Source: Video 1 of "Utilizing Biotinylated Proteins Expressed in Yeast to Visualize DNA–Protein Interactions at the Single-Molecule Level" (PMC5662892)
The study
The authors biotinylate Avi-tagged proteins in budding yeast with the ligase BirA, purify them, label them with streptavidin-coated quantum dots (Qdots) and image them with DNA by TIRF microscopy. Test proteins are RPA (single-strand binding) and ORC.

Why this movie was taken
It tests labelled RPA on single-stranded DNA. There are no cells. 5′-biotinylated ssDNA made by rolling circle replication is tethered to a PEG/biotin-PEG coverslip in a flow cell. RPA biotinylated on Rfa2 was mixed 1:1 with Qdot705, pumped in at 0.1 nM and incubated for 5 min. Single greyscale panel: bright signal is Qdot705 (405 nm excitation); no DNA stain is described for ssDNA. Qdots can also stick to biotin-PEG on the surface. Methods give buffer flow of 100 µl/min (left to right in the paper's schematic), 100 ms exposure and 100 ms interval; no clock is printed. 51 frames. Scale bar 20 µm.

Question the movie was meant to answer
Where does the Qdot705 signal appear in the field, how is it arranged, and does it move or change under flow?

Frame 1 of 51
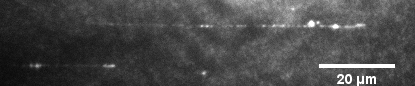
RPA, the heterotrimer of Rfa1, Rfa2 and Rfa3, coats single-stranded DNA during replication and repair, protecting it and removing the hairpins that would otherwise fold it into a compact coil. Here purified yeast RPA carries a streptavidin Qdot705 on biotinylated Rfa2, and its substrate is a long rolling-circle strand held to the coverslip by its 5′ biotin and drawn out by buffer flow. Because the ssDNA is unstained, the Qdots alone reveal it. The experiment asks whether labelled RPA decorates the strand and stays on it under flow.

RPA already appears bound: Qdot705 signal forms a straight, beaded row about 70 µm long, with a second row of roughly 25 µm below it, both parallel to the expected flow axis. Such alignment fits many RPA complexes sharing one stretched molecule better than random sticking to biotin-PEG, which could explain the isolated spots off the rows. Coverage is uneven, with dim stretches between beads and a few very bright foci toward the presumed downstream end of the long row. Those foci are probably several Qdots clustered together or on a locally compacted strand. One frame cannot show which parts are free to move or where the tether lies.

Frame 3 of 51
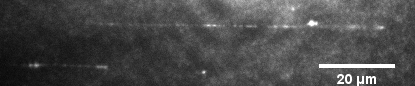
The long RPA-coated strand is extending like an elastic tether, carrying its bound RPA with it. Over two frames, about 0.2 s at the stated interval, its downstream end advances roughly 5 µm. RPA-Qdots near the middle shift only 1–2 µm and those at the upstream end stay put, so displacement grows with distance from a presumed upstream tether. RPA sliding independently would not readily give this graded, order-preserving movement.

The shorter strand does the opposite: its downstream end retracts about 2 µm while its upstream cluster stays fixed. Opposite motions exclude stage drift and argue against one uniform change in flow, so each flexible molecule is probably fluctuating or relaxing separately.

The bright focus beside the long strand does not move, so, correcting my earlier note, it is probably surface-bound rather than part of the mobile strand. The bright cluster downstream of it travels with the strand but dims sharply, perhaps through blinking, motion blur or rising out of the evanescent field; RPA loss cannot be inferred.

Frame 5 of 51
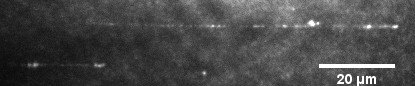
The long ssDNA strand keeps extending under flow but is slowing as it does so, as expected of a tethered polymer nearing the balance between drag and its own elastic recoil. Its downstream end advances about 2.5 µm in the first 0.1 s step and a little over 1 µm in the next. RPA-Qdots midway along move about 1–2 µm, while those furthest upstream stay put. Most of the lengthening lies in the middle and downstream parts; the upstream stretch is probably already taut, or partly held to the surface. The last two bright clusters move almost as a unit.

The travelling cluster that had dimmed is bright and compact again, so its dimming was reversible and RPA loss is not needed to explain it. Its total light, not just its peak, had dropped by about a third, and it brightens in the first step while still moving about 3 µm. Motion blur along the strand is therefore unlikely to be the whole cause; a brief rise in the evanescent field or blinking probably contributed. The shorter strand retracts less than 1 µm and then holds. The surface-bound focus remains fixed.

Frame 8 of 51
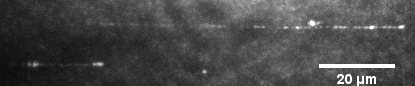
The RPA-coated strand is now close to its extension limit, and its motion is changing from steady stretching to small fluctuations. Its downstream end advances a little under 1 µm in each of the first two steps, then barely moves. The last two bright RPA clusters no longer travel as a unit: their spacing grows by about 1 µm, so the terminal segment itself is lengthening. In a tethered polymer under flow, tension is lowest near the free end, so late stretching there is expected.

RPA-Qdots in the middle move downstream about 0.7 µm, then slip back by roughly as much while the tip holds, probably a brief elastic or thermal fluctuation. The shorter strand also retracts just under 1 µm and then re-extends, so its shortening was reversible. Beads along the downstream part sharpen as it slows, while a midway cluster dims; blinking or height changes could cause this, so RPA binding or loss cannot be inferred.

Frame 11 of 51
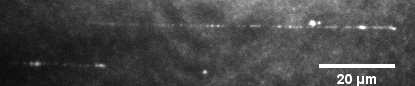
The long RPA-coated strand is now recoiling, so the near-limit I inferred in the last note was only a temporary maximum. Its tip retreats about 2 µm over three frames, roughly 0.6–0.9 µm per step. RPA-Qdots midway along shift back about 1–2 µm, while the upstream end barely moves. This graded, order-preserving return mirrors the earlier extension, as expected if RPA stays bound while the ssDNA shortens elastically. The last two clusters keep nearly the same spacing, so most shortening occurs upstream of them, and the tip bends slightly sideways, consistent with low tension at a free end.

The shorter strand first extends about 1 µm, then slips back slightly, which argues against a uniform drop in flow. Tethered DNA in other shear-flow experiments cycles this way as thermal motion moves it between faster flow and slower flow near the wall. The sharpening of some upstream beads could reflect such a height change, or simply less motion blur.

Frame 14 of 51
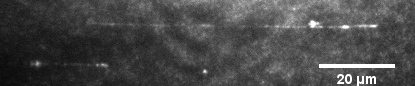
The long RPA-coated strand is recoiling faster, so drag has probably fallen well below the elastic tension stored in the ssDNA. Its tip retreats about 5 µm in 0.3 s, at a steady 1.5–1.7 µm per step, roughly twice the previous rate. RPA-Qdots midway along move back about 2.5 µm and the last large cluster about 4.5 µm, while the upstream end stays put. Order is kept, and about half the shortening occurs upstream of the midpoint, so tension is relaxing along much of the molecule rather than only at its free tip.

The shorter strand extends by about 0.7 µm meanwhile, and the surface-bound focus stays fixed, again arguing against stage drift or a uniform drop in flow. The terminal segment remains bright and has straightened; it may have moved nearer the wall, where flow is slower. Midway beads smear and fade, largely consistent with motion during each exposure, so this does not show RPA loss.

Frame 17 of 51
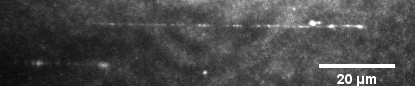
The long RPA-coated strand is still recoiling, but its tip is slowing, so elastic tension and drag are probably coming back toward balance. The tip retreats about 2 µm in the first step, then 1 µm, then roughly 0.6 µm. The last large RPA cluster moves back about 3.5 µm in all, beads farther upstream about 2 µm, one near the middle only 0.5 µm, and the upstream end stays put. Shortening is now concentrated in the downstream half, where tension should be lower, whereas the preceding recoil also drew heavily on the upstream half.

RPA-Qdots that had smeared and faded midway resolve again as discrete beads in the same order. This supports motion blur, possibly with height changes, over RPA loss; the strand's RPA pattern survives the recoil.

The shorter strand retracts about 1 µm, then re-extends by a similar amount in the last step, its downstream cluster blurring. The two molecules still fluctuate independently.

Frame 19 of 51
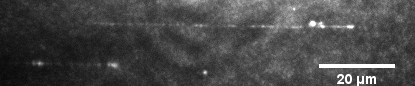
The long RPA-coated strand is still shortening, so the balance I inferred in the last note was only a brief slowing. Its tip retreats about 1.2 µm in each step, twice the preceding step. The last large RPA cluster follows by about 2.3 µm in all, keeping its spacing from the tip, so the terminal segment is carried back almost intact. RPA-Qdots midway move back about 1 µm and the upstream end barely moves, placing the shortening across the middle and downstream parts.

RPA signal along the upstream half fades although that part hardly moves lengthwise, so lengthwise motion blur is a weak explanation there. With tension falling, the slacker ssDNA may be wandering sideways or rising in the evanescent field; blinking is possible, and RPA loss is not shown.

The shorter strand extends about 2.2 µm in one step, then only 0.4 µm, with its upstream cluster fixed. This is its largest opposing movement so far, further evidence that the two molecules fluctuate independently.

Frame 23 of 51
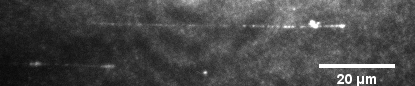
The long RPA-coated strand is still recoiling but slowing again, so its elastic tension and drag are moving back toward balance. Its tip retreats about 0.9 µm in each of the first two steps, then only about 0.3 µm per step. The last mobile RPA cluster follows by about 2 µm and stops beside the fixed surface focus; their overlap need not mean binding. Beads near the middle move back about 1.3–1.6 µm and those farther down a little over 2 µm, while the upstream end stays put. Over half of this shortening therefore lies upstream of the midpoint, so tension is relaxing well into the strand rather than only near its free end.

As downstream RPA-Qdots slow, they resolve into a close series of beads, showing that RPA still decorates this shortened stretch. Midway beads sharpen first, then fade as they slow; local height changes or blinking are more likely than RPA exchange.

The shorter strand extends, then retracts, ending about 1 µm shorter in reach. Correcting my earlier view, its upstream cluster is not fixed: it slips back roughly 1 µm over the last two steps, so the tether probably lies farther upstream.

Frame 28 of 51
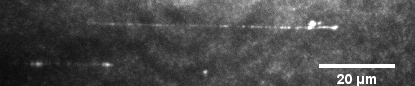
The long RPA-coated strand is still creeping back, its tension and drag close to balance but not settled. Its tip retreats about 2 µm in 0.5 s, mostly in the first two steps, then 0.1–0.4 µm per step. RPA-Qdots just upstream of the last cluster follow by about 1 µm, midway beads barely move, and the upstream end stays put, so shortening is now confined to the downstream part, where tension should be lowest. The tip also swings briefly sideways and realigns, as a slack free end can.

The last mobile RPA cluster moves back about 1.5 µm, passing slowly from the downstream to the upstream side of the fixed surface focus. It lingers close to the focus for several frames, but beads well upstream pause as well, so a slow recoil explains this without attachment. A brief contact cannot be excluded; lasting capture can, because the cluster moves on.

The shorter strand retracts about 2.5 µm in two steps, then re-extends by about 2 µm; its upstream cluster shifts slightly back and forward with it, supporting a tether farther upstream. Midway RPA signal brightens and fades again without showing binding or loss.

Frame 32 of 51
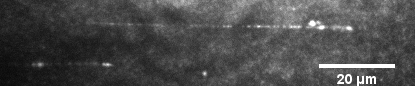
The long RPA-coated strand has reversed and is stretching again, so drag has probably overtaken the elastic recoil. Its tip holds for one step while the last mobile RPA cluster slips back about 0.5 µm; then both move downstream, the tip by nearly 4 µm in 0.3 s. RPA-Qdots near the middle advance about 1 µm, downstream beads nearly 3 µm, and the upstream end stays put. The same graded, order-preserving motion in both directions shows reversible stretching with RPA still bound.

The last mobile cluster passes the fixed surface focus again, now moving downstream without stalling, strengthening the case against capture.

RPA signal between that cluster and the tip fades and broadens while both ends stay bright and keep similar spacing. Motion blur may contribute, but this segment may also be rising into faster flow, which would favour extension; RPA loss is not shown.

The shorter strand extends about 0.8 µm, then retracts as the long one keeps stretching, so they still fluctuate independently.

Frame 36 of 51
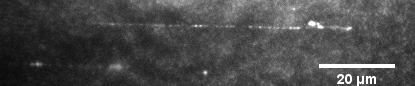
The long RPA-coated strand has overshot the balance between drag and elastic tension: it stretches once more, then recoils. Its tip advances a little over 2 µm in the first step and holds for the next. It then slips back slightly, by no more than about 0.5 µm, and a little over 2 µm in the last step, ending close to its starting reach. The last mobile RPA cluster follows the same course, downstream beads move less, and the upstream end stays put.

The terminal segment, which had faded, resolves into beads as the strand pauses, then smears again during the fast recoil, so its RPA was still bound. Motion blur cannot be the whole cause of the last smear: the tip and the cluster on either side stay compact while moving comparably fast, and the segment broadens sideways too. It is probably also swinging, or changing height, within each exposure.

The shorter strand extends only about 0.3–0.5 µm per step at first, then about 1.5 µm as the long one recoils. Its downstream cluster becomes diffuse sideways as well as lengthwise, which lengthwise motion blur alone cannot explain. That end is probably rising from the surface into faster flow, or swinging sideways, supporting independent height-driven fluctuations.

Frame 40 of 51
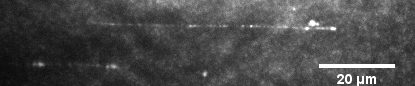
The long RPA-coated strand is recoiling again, with drag and elastic tension drawing back toward balance at its tip. The tip retreats about 1.6, 1.4, 0.7 and then 0.3 µm per step. Downstream RPA-Qdots move back 2–3 µm, middle ones about 1 µm, and the upstream end stays put. In the last step the final mobile cluster slips back about 1 µm while the tip nearly holds, so the terminal segment, compressed until then, re-lengthens. That cluster had slowed beside the fixed surface focus before slipping past it. The chain may simply relax locally rather than uniformly, or the cluster may have caught there for about 0.1–0.2 s; it is not held.

RPA beads near the tip are already distinct in the first step, despite fast retreat, so that segment has probably steadied or settled closer to the surface.

The shorter strand extends briefly, then retracts about 2 µm as its diffuse downstream cluster becomes compact, fitting a return toward the wall. Both strands shorten together over the last three steps, so a small shared drop in flow cannot be excluded here.

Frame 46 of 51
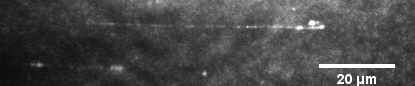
The long RPA-coated strand pauses, then recoils in a burst, so drag on it has probably dropped again below its elastic tension. Its tip creeps back only about 0.7 µm over three steps, then retreats about 1.3, 0.9 and 0.2 µm. The last mobile RPA cluster barely moves before slipping back 1.2 µm with the tip. It then almost holds while the tip keeps retreating, shortening the terminal segment by about 1 µm overall. Middle beads move less and the upstream end stays put. RPA signal midway fades again with little movement, so height change or blinking remains likelier than loss.

The shorter strand retracts slightly, then extends about 2 µm, its downstream cluster spreading as the long strand recoils. This weakens the shared flow drop I allowed for earlier.

A small RPA-Qdot spot beside the fixed focus shifts back and forth by about 0.5 µm, probably on a short flexible tether. It briefly overlaps the passing strand, then separates, so no lasting attachment is evident.

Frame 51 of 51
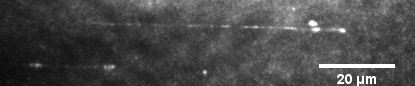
The long RPA-coated strand reverses from recoil to rapid extension, so drag has again overtaken its elastic tension. Its tip slips back about 0.5 µm to its shortest reach, recovers about as much, then advances about 1, 2.7 and 1.6 µm. The last mobile RPA cluster lags, moving about 0.9, 1.4 and 2.2 µm, so the terminal segment lengthens first and the pull then reaches farther upstream. Middle beads advance less and the upstream end stays put. The cluster passes the fixed surface focus at its fastest, again without capture.

The tip spreads sideways during its largest step, then becomes compact and bright again. This fits a brief rise into faster flow or a sideways swing, with motion blur contributing, and shows its RPA was retained. The small spot is no longer resolved beside the focus as the strand moves on. It was unresolved in some earlier frames too and came back, so it has probably swung against the focus; blinking is possible, and loss or transfer to the strand is not needed.

The shorter strand retracts nearly 2 µm as its downstream cluster sharpens, moving oppositely once more. Over about 5 s, RPA-Qdots keep decorating the reversibly stretching strand; measuring binding lifetime would need longer recording.

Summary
RPA binds single-stranded DNA and removes its hairpins. Here RPA carries Qdot705, and the unstained ssDNA is apparently held near its upstream end and pulled out by flow, so drag works against elastic recoil. At the stated 0.1 s interval, the long strand's tip advances about 10 µm by 0.7 s (frames 1–8), giving a visible reach near 84 µm. It recoils through frame 28 (2.7 s), re-extends by about 3.2 s, then recoils again to roughly 63 µm near 4.6 s. In the last 0.3 s it extends by about 5 µm. RPA displacement grows toward the free end and the major beads keep their order, as expected of RPA bound to one elastic molecule. The shorter strand fluctuates by a few micrometres, often in the opposite direction, so uniform flow changes cannot explain the motion; each molecule probably moves through different flow speeds near the wall, as in the cyclic dynamics described for other tethered DNA (PMC12377632). Transient fading and smearing mostly recover, so they do not demonstrate RPA loss.

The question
The movie answers this clearly for arrangement and movement, and partly for specific binding. Qdot705 signal lies mainly in two separate, beaded rows parallel to the presumed flow axis, with uneven coverage and bright clusters (frame 1), plus a few isolated spots. The rows stretch and recoil, with the largest displacements downstream (long row: frames 1–8, 8–28, 28–34, 34–47, 47–51), while surface-bound spots stay fixed throughout. The signal persists for 5 s. This strongly supports labelled RPA on flexible tethered ssDNA. However, the excerpt has no DNA stain or Qdot-only control, the tethers are not directly visible, and no unambiguous binding or release event is seen.

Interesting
1. Gaps and clusters largely persist as the strand stretches, and sparse stretches change length by about as large a fraction as bead-rich ones. In other work ssDNA without RPA stays compact and cannot be drawn out by flow (PMC3912175), so the gaps probably carry RPA that is unlabelled or dim. Residual hairpins or multivalent Qdots bridging several RPAs could add to the patchiness; its cause is uncertain. Titrating RPA, varying the Qdot ratio and using directly dye-labelled RPA would help separate these.

2. The first 7 µm or so of the long row moves less than about 0.3 µm while the tip ranges over about 21 µm; an evenly stretching chain would carry its beads there nearly 2 µm. Beyond it, successive stretches shorten by similar fractions, about a quarter to a third, rather than progressively more toward the free end. Higher tension near the tether could contribute, but this abrupt change moderately favours local attachment, perhaps RPA-Qdots pinning ssDNA to biotin-PEG. Blocking free streptavidin sites with biotin, omitting surface biotin away from tethers, or stopping and reversing flow would test it.

3. The two strands often move oppositely, in about 60% of steps, so they do not follow a shared flow change. Five seconds hold too few cycles to show whether they are fully independent. Their ends sometimes spread sideways as they extend, but at similar speeds this spread is not clearly greater in extension than in recoil, so a height-driven cycle remains a hypothesis. Three-dimensional tracking at several flow rates, with beads reporting local flow, would test it. Comparing strands with and without RPA, using an end label, would show whether RPA changes their elasticity.

